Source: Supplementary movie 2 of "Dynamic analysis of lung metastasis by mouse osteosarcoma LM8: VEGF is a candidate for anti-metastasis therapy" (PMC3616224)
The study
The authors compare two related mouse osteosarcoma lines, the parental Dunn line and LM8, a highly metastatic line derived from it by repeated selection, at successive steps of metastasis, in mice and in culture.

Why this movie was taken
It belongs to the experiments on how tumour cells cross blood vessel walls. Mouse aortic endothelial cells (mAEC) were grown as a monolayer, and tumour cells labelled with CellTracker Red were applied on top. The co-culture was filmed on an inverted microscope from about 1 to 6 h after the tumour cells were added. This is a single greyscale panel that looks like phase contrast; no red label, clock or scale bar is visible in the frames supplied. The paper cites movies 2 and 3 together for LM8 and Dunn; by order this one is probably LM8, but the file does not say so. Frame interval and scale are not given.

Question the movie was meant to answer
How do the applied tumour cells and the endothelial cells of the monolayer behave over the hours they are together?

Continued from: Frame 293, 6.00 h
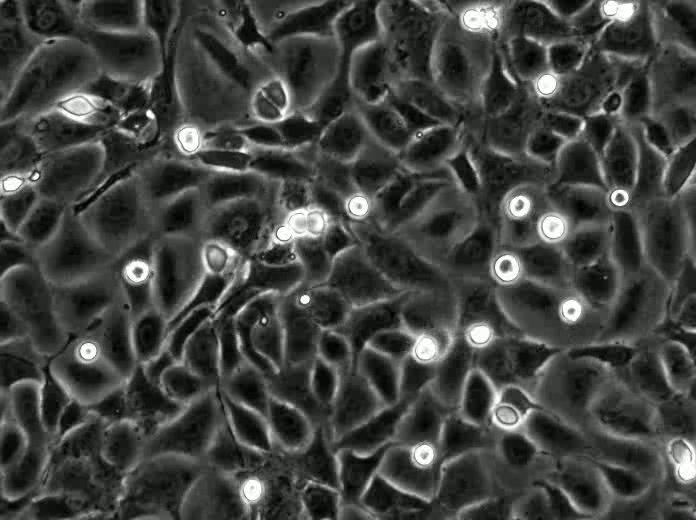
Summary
Osteosarcoma cells (probably LM8) must adhere to an endothelial sheet, flatten, and then pass between or through its cells. At 1.00 h about two dozen compact, refractile cells lie on the sheet. Early contacts are probably weak: some cells roam, even over dark patches, and leave without visibly changing them (1.07–2.1 h). Spreading is rare and reversible. An upper-left cell becomes a teardrop by 1.74 h. A cell that wandered down from the top edge becomes a grey wedge among endothelial cells at the right margin by 2.54 h. A lower-left lens-shaped cell rounds up again at 4.2–4.6 h. Most others stay round; some bleb and recover, but one ends shrunken.

The sheet is a dividing layer. From about 2.0 h, flat cells contract, most of them then cleave and most daughters re-flatten, in roughly ten divisions by 5.1 h; contractions that might have been responses to intruders mostly proved mitotic. The daughters rebuild the sheet, and I see no general retraction. One upper-right division gives unequal, shrinking products (4.73–5.33 h). The teardrop cell also rounds and divides (2.75–3.23 h), and its daughters flatten slowly.

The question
The movie answers this partly. Over five hours most applied cells stay round, shifting or blebbing on the endothelium (compare 1.00 and 6.00 h), while a few spread. The best case is the right-margin wedge cell, followed from roaming at 1.2 h to flat by 2.54 h; it resembles the intercalation into endothelium described for uveal melanoma cells (PMC4266671), though its depth is unknown. The endothelium persists and keeps dividing (3.07 and 4.13 h), without general retreat; one shrinking body beside the central tumour pair stays unexplained. Transmigration is neither shown nor excluded, because phase contrast gives no depth and the tumour label is absent, so the identity of most spread or dividing cells is inferred. Nor can this movie alone compare LM8 with Dunn.

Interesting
1. Several sheet cells divide without fully rounding, keeping long processes (4.13 h); one daughter respreads along them (5.33 h). Retraction fibres guide daughters into the mother's footprint in other cells (PMC7614879); whether they also limit gaps in this sheet is a guess. Test: image labelled integrin, VE-cadherin and actin, with tracer leakage, while perturbing mitotic adhesion.

2. The teardrop cell's daughters stay round until about 4.1 h, nearly an hour after cleavage, and never spread wide, while several sheet-cell pairs flatten within about 15–30 minutes. The contrast is not clean: the right-margin pair needed about 50 minutes, and one lower-left daughter was still compact nearly an hour after cleavage. Weak tumour-cell adhesion is therefore only one possibility. Test: track labelled LM8 and Dunn divisions on endothelium and on bare matrix.

3. Blebbing has two outcomes. The bottom cell (3.8–4.3 h) and the upper-right cell (5.16–5.66 h) recover a smooth outline within about half an hour, whereas the right-hand cell that blebs from 4.13 h is left, from 5.1 h on, at less than half its former area. Recovery and shrinkage are both clear; whether blebs probe junctions, reflect stress or precede death is open. Test: confocal imaging with membrane and caspase reporters, with and without ROCK inhibition, scoring entry.

